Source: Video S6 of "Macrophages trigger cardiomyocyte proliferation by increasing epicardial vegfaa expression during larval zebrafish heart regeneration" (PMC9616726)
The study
The authors use a laser to injure the ventricular apex of living 3-day-old (72 hpf) zebrafish larvae, follow the heart for 48 h, and test what macrophages do in its recovery.

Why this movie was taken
It is part of the basic description of how the lesion changes in an injured heart. The larva is Tg(myl7:GFP), with GFP marking the myocardium (green); no macrophage ablation or drug is mentioned for it. One living, beating heart was filmed by heartbeat-synchronised light-sheet microscopy, each stack locked to a set phase of the beat (usually mid-diastole). The stacks are shown as a 3D surface render of the GFP signal, in a single panel. Tissue without GFP is not rendered; the lesion appears as a hole in the surface. Labels in the opening frame mark the ventricle and circle the laser lesion. Scans in the study were 3-5 min apart; the printed clock gives hours post injury (hpi), reading 11.2 hpi in the last frame. The opening frame has no clock. Scale bar 50 µm.

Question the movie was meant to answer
What does the myocardium at and around the laser lesion do over the hours after injury?

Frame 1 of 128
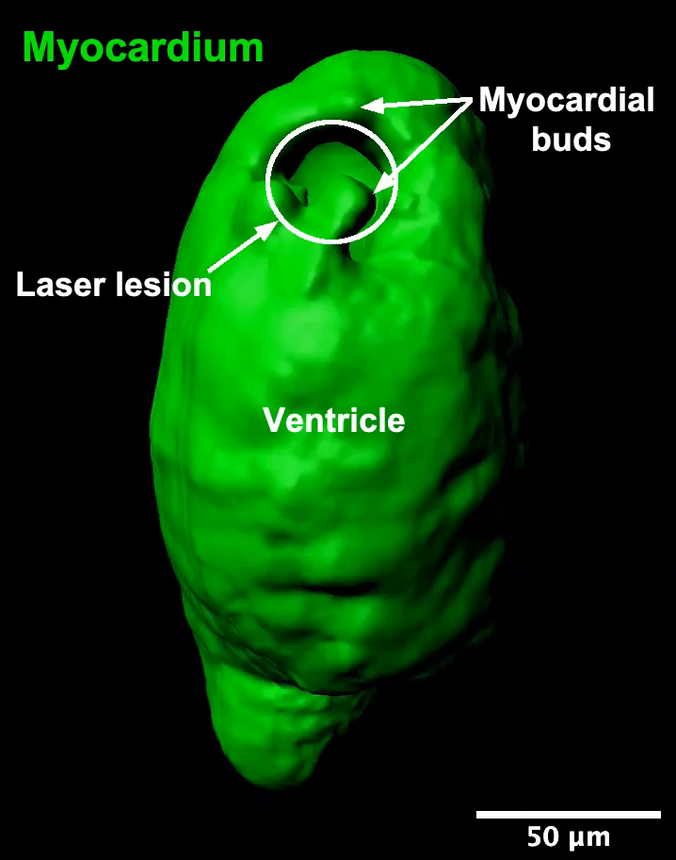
The ventricle of a 3-day-old zebrafish is a thin muscular pump. At this age its wall is known to be roughly one cardiomyocyte thick, with early trabeculae inside, an endocardial lining and an epicardium beginning to cover it. Coupled cardiomyocytes contract together to eject blood, so the myocardium must repair itself while under load with every beat. Here, myl7:GFP shows only the muscle, and heartbeat-locked imaging lets slow remodelling be followed without the motion of contraction.

The laser has killed or removed cardiomyocytes at the apex, leaving a gap in the muscle roughly 30-35 µm across, probably a few cells wide. It need not be an open perforation, since endocardium, epicardium, debris or clot could span it unseen. The rest of the ventricular wall is continuous, down to the narrow myocardial neck at the opposite end, probably the outflow region, so the damage is local.

The border myocardium is already uneven: a blunt bud projects from the basal margin into the gap, a small pointed process juts from one side with a rounded side bud on the wall next to it, partly covered by the lesion circle, and a second labelled bud lies on the apical rim. These may be surviving cardiomyocytes extending into the lesion, but wounded remnants or exposed trabeculae could look similar. The movie will test whether they persist, extend, meet or retract.

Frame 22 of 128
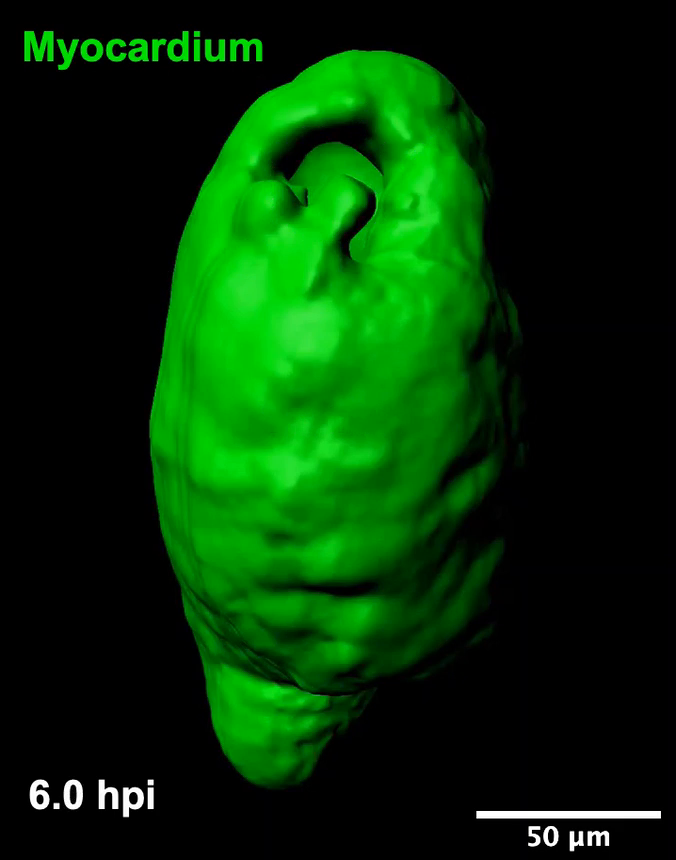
The wounded ventricle does not change in this interval: the opening frames hold one and the same surface, so no biological time has passed. The clock now reads 6.0 hpi, so the heart has already had hours to respond before the movie begins, and the buds' origin was not filmed.

With the labels gone, the border myocardium reads more clearly. The basal bud is a knob on a narrower stalk, separated from the neighbouring wall by a deep notch, and the side bud stands clear beside the pointed process. Rounded tips suit border cardiomyocytes that have lost neighbours on one side and bulge into the gap, but damaged remnants remain possible. The GFP-positive surface deep inside is probably the opposite wall, not repaired muscle.

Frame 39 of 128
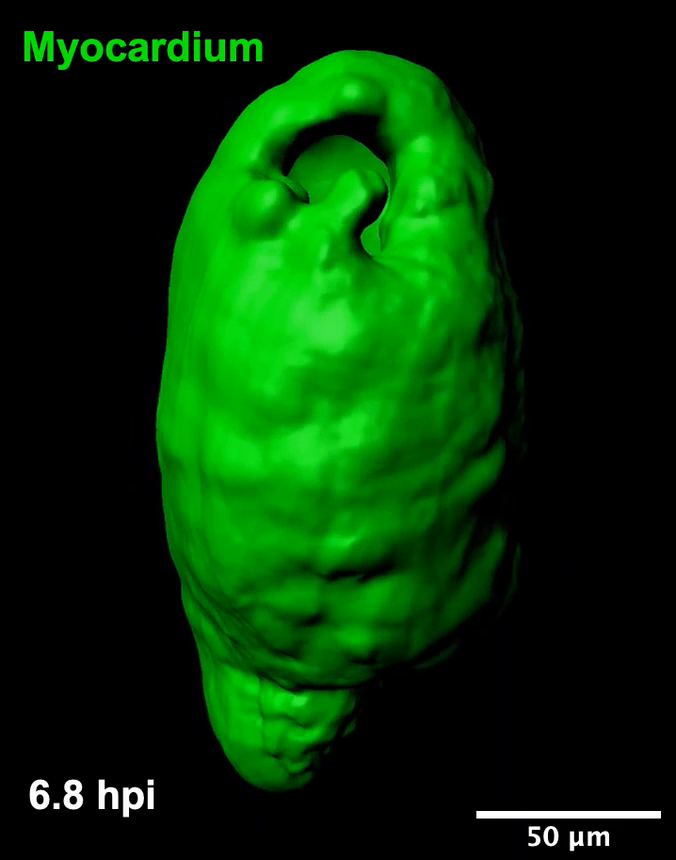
The border myocardium is now active, but the lesion is not closing overall: over about 50 minutes the gap keeps roughly its width while the muscle around it changes shape. The basal bud stays anchored by its stalk, but its rounded head looks more angular and comes to lie close to the opposite lateral margin, leaving only a narrow cleft. At 6.6 and again at 6.7 hpi a small protrusion, undercut by a crevice, stands up from that margin and seems to touch the bud. By 6.8 hpi the protrusion has flattened and the two look separate, so no stable bridge has formed. A surface threshold merging two close edges could mimic the touch, but two successive renderings make a short-lived protrusion of border muscle more likely.

The neighbouring side bud and the knob on the apical rim round up and stand out more, so several border regions are changing. The persistent, mobile basal bud weakens the idea of inert debris. Surviving cardiomyocytes are probably reshaping through their actin cytoskeleton and adhesions, since this is too quick for division to be needed, though passive displacement by the beating wall remains possible.

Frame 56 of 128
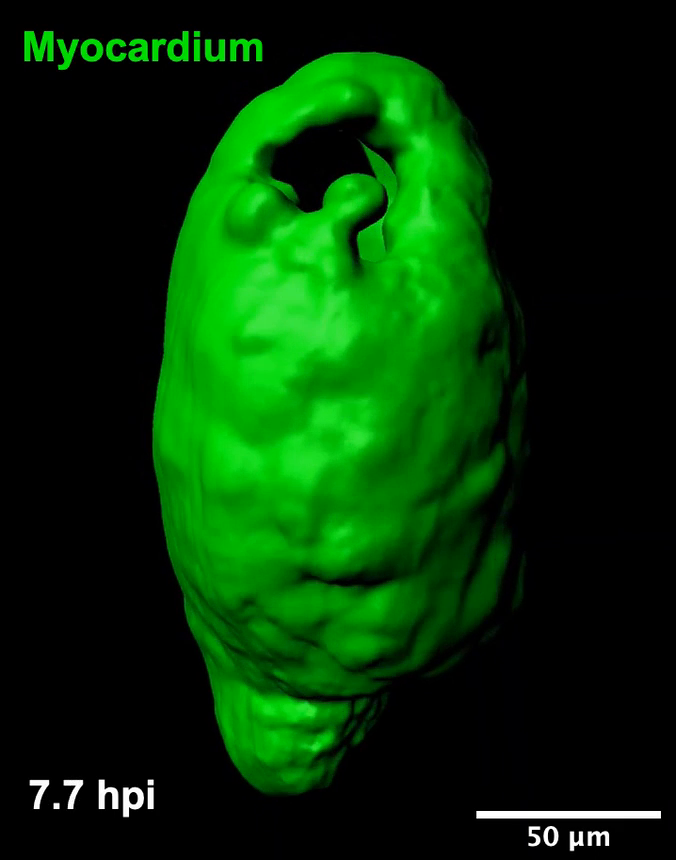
The myocardium still is not closing the lesion. Over about 55 minutes its border cells reshape in place, and the gap stays at least as wide as before. The clearest steady change is on the apical rim, where the discrete knob broadens into an elongated lip along the margin from about 7.4 hpi. Border cardiomyocytes there are probably spreading or bulging along the edge rather than across it.

The basal bud stays anchored and ends as a rounded head on a narrow stalk, still without a stable bridge to the opposite margin. A rounded tip suggests a cell with little adhesion ahead of it, either still rearranging or partly detaching; the render cannot separate these. Its head looks angular again at 7.1 hpi, when the deep surface fills the gap behind it, so part of that change is probably rendering. The side bud persists.

The deep GFP-positive surface is last seen whole at 7.1 hpi, comes and goes in part, and is only a sliver along one lateral margin by 7.6-7.7. The opposite wall is probably dropping below the render threshold or turning from view, though loss of dim muscle remnants from the lesion floor cannot be excluded. The darker gap is therefore not, by itself, a new perforation.

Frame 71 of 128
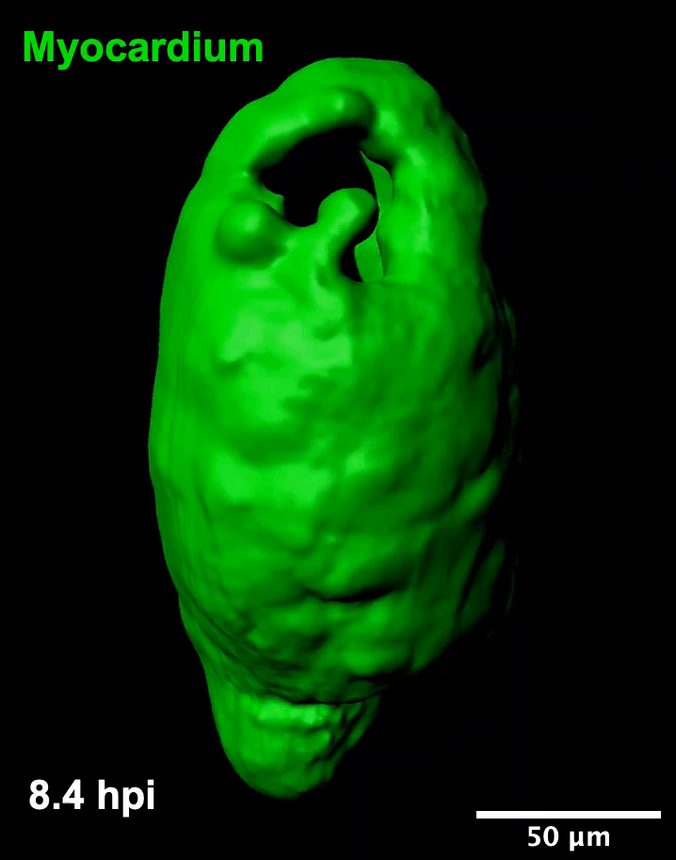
The lesion border is rounding up, with no bridging. Over about 40 minutes the basal margin and both its buds move about 4 µm away from the heart's tip, but the intact wall below them moves nearly as far and the apical rim follows by about 2.5-3 µm. The gap is therefore only 1-2 µm longer at 8.4 hpi, and most of the movement is probably a change in heart pose or filling, with at most a little stretch of the muscle around the missing cells.

The side bud changes most steadily: from an outline about 14-16 µm across it becomes a nearly spherical dome of about 18 µm, set off from the wall by a sharper crease. That size fits one cardiomyocyte, or perhaps two, rounding outward, probably by contracting the cortex and loosening junctions. In other zebrafish hearts, mutant cardiomyocytes can be extruded outward [PMC6329608], but this one remains attached, so extrusion is only a possibility.

The basal bud keeps its stalk, and its head becomes less hooked toward the lateral margin as the notch beside it widens. It has neither detached nor found a stable partner.

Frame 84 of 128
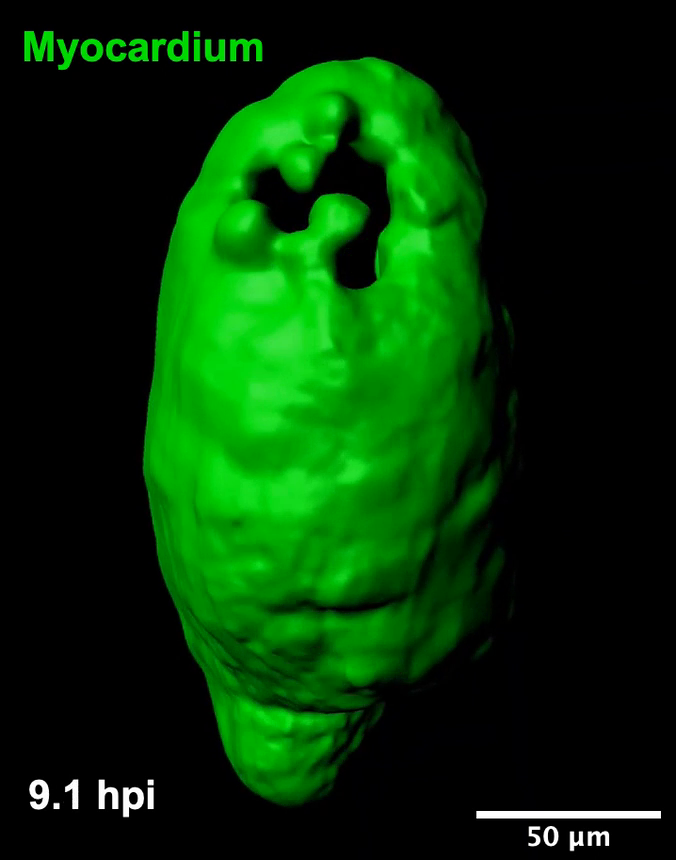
The lesion border shifts from reshaping in place to sending muscle into the gap. A small isolated piece of myl7:GFP-positive material appears inside the lesion at 8.6 hpi; by 8.7 it is larger and reaches toward the basal bud's head by a thin tail. At 8.8 hpi a blunt new bud hangs from the apical-lateral rim with its tip where the piece had been, and it persists through 9.1, ending about 3 µm from the basal bud's head. The piece and the bud's tip are probably the same cardiomyocyte, first joined to the rim by a part too thin, dim or deep to render. A bud of this size within minutes is fast for new outgrowth, so a deeper trabecular cell moving outward is possible; a GFP-positive fragment could also explain the first sighting.

The elongated apical lip meanwhile resolves into a rounded knob, apparently joined to the new bud at 9.1, so border cells there are probably rearranging their adhesions. The basal margin itself does not advance, and the side bud stays attached. Local narrowing by protrusion has begun, but no bridge spans the lesion yet.

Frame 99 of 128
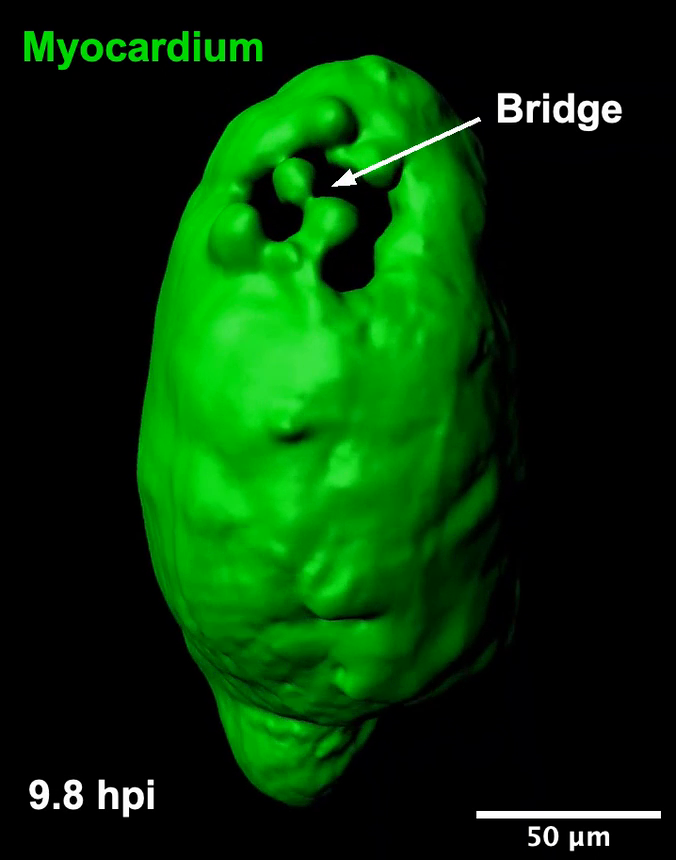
Border myocardium from opposite sides of the lesion has now met. The rim bud and the basal bud, about 3 µm apart at 9.2 hpi, are joined by a waist less than 2 µm wide at 9.3. The join, labelled a bridge at 9.6, is about 4.5 µm wide at 9.8. The contact comes first and the rim bud then shifts about 3 µm toward the basal bud, whose head hardly moves that way, as if the new link were shortening or spreading. Unlike the brief touch at 6.6-6.7 hpi, it persists over several time points, so surface thresholding alone is a weaker explanation. In an earlier study of the same injury type, border cardiomyocytes also protruded into the wound and bridged it [PMC8601713]. The bridge divides the gap into a small and a larger opening, while most of the lesion remains unclosed.

The rim bud loses its apparent link to the apical knob, leaving only a speck that is gone by 9.7, so its cell is probably exchanging one adhesion for another. Cadherin junctions may be forming at the waist, but GFP cannot show adhesion or electrical coupling.

From 9.7 hpi a further lobe projects from the opposite apical-lateral rim, either another protruding cardiomyocyte or trabecular muscle becoming exposed. The side bud stays attached.

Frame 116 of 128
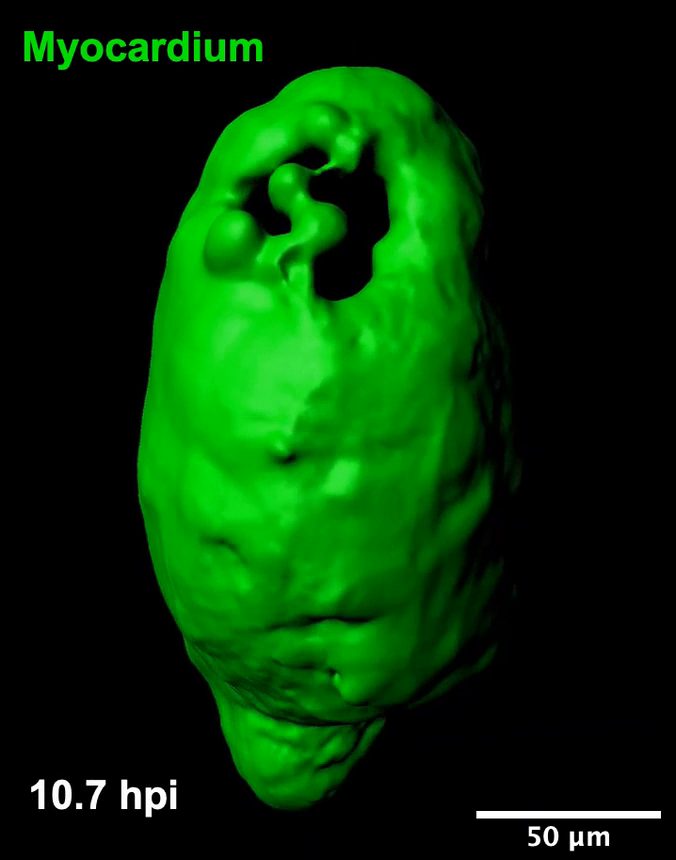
The border myocardium is consolidating its first bridge and building a second contact. Between 9.8 and 10.7 hpi, the waist between the rim bud and basal bud thickens from about 4.5 to 8 µm, most of it by 10.1, giving a continuous, sinuous column. Lasting and widening for more than an hour makes a real attachment more likely than chance apposition; the cells are probably enlarging their shared contact, perhaps through cadherin and actin, which GFP cannot show.

The lobe from the opposite apical-lateral rim lies against the apical knob by 10.1-10.2 hpi, loses its rounded form and becomes angular, as expected of a cell under tension or gaining adhesions. A fine strand reaches from it to the rim bud at 10.2-10.3, is absent at 10.4-10.5, and appears again from 10.6, so this link is still tentative. If real, it adds a second muscular path from the column to the apical margin.

The smaller opening, between column and side bud, loses roughly a quarter to a third of its projected area as the waist fills in. The larger opening has not shrunk and widens where the lobe left, so the muscle is spanning the lesion with struts rather than advancing its whole edge. A pit begins to open in the column's basal foot. The side bud stays attached.

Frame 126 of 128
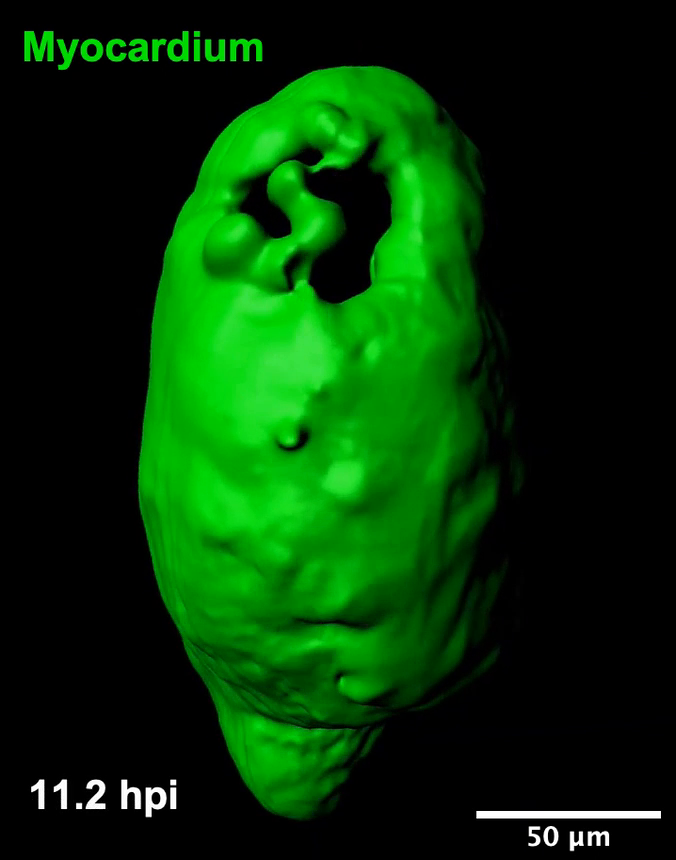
The border myocardium holds its first bridge, but has still not closed the lesion by 11.2 hpi. The column between the rim bud and basal bud keeps its sinuous form and stays 8-9 µm thick at the waist, so it has now lasted nearly two hours and probably bears load through real cell-cell attachment.

Its ends are less settled. The fine strand to the apical lobe persists to 10.9 hpi, breaks, then re-forms at 11.1-11.2, while the lobe rounds up against the apical knob. In the same interval, around 10.9-11.0, the rim near the side bud bulges against the column's head and then withdraws. Repeated contact at the same sites suggests cells probing for a partner, though a process thinned near the render's threshold would look the same. At the basal end, a pit in the column's foot shallows, then deepens by 11.1-11.2, leaving a side root that runs to the edge of the side bud and only a slender link to the margin. The muscle may be redistributing its anchorage under tension.

The side bud stays attached and the larger opening does not shrink, which supports strut-like bridging before any edge-wide closure.

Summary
The larval ventricle is a thin sheet of coupled cardiomyocytes that must keep pumping while it repairs. The laser removed muscle at the apex, leaving a gap about 35 µm across, while the rest of the wall stayed continuous. At 6.0 hpi the border already carried buds. From 6 to 8.4 hpi these buds reshaped in place: the basal bud stayed on its stalk, briefly touching the lateral margin at 6.6-6.7, the side bud rounded into a dome of about 18 µm, and the gap lengthened by only a few micrometres. At 8.6-8.7 hpi a GFP-positive piece appeared in the gap, and by 8.8 a new bud hung from the apical-lateral rim. It met the basal bud at about 9.3 hpi, was then drawn toward it, and the narrow join thickened from under 2 µm to 8-9 µm, a sinuous column that lasted to 11.2 hpi. A fine strand toward the apical knob formed, broke and re-formed. The column is probably held by cardiomyocyte junctions and remodelled by actin, neither of which was imaged. The lesion was subdivided by muscle but did not close.

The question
Surviving border myocardium forms buds that persist, change shape and join across the lesion, making a bridge before the margin as a whole advances. This fits an earlier study of the same injury type, in which border cardiomyocytes protruded, bridged and gradually sealed the wound [PMC8601713]. The movie answers the question partly. Frame 1 shows the early buds, frames 39 and 71 show reshaping without bridging, frame 99 shows the labelled bridge at 9.8 hpi, and frame 126 shows it thickened and connected toward the apical rim, with a large opening remaining. The movie does not show how the first buds arose, final closure, cell identities, division or electrical coupling. One heart, with no macrophage label or uninjured control, cannot show how typical this is or whether macrophages contribute.

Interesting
1. The bridge's basal foot splits by 11.2 hpi, leaving a root beside the side bud and a slender link to the margin. Cells may be shifting their anchorage under tension. Confidence is moderate for the shape, low for the cause. Membrane and N-cadherin reporters, plus laser cutting of the bridge to measure recoil, would test this.

2. The side bud becomes a dome by 8.4 hpi and remains attached at 11.2, taking no visible part in the span, although the bridge's side root comes to end at its edge. It could be a cardiomyocyte stalled before extrusion, a damaged cell, or an anchor for the bridge. Confidence is high that it persists, low about its fate. Photoconverting that cell, with a death reporter and longer filming, would distinguish these.

3. A small bump, about 5 µm across, rises on the intact wall well away from the lesion from 9.7 hpi and is sharpest at 11.2; a similar one appeared in the same general region at 7.3-7.6 hpi and vanished. It could be a cardiomyocyte bulging outward, a blebbing or dying cell, or a local fault in the rendered surface. Confidence is moderate that it is raised, low about its cause. Raw optical sections, a myocardial membrane marker, a death reporter and uninjured controls would test it.

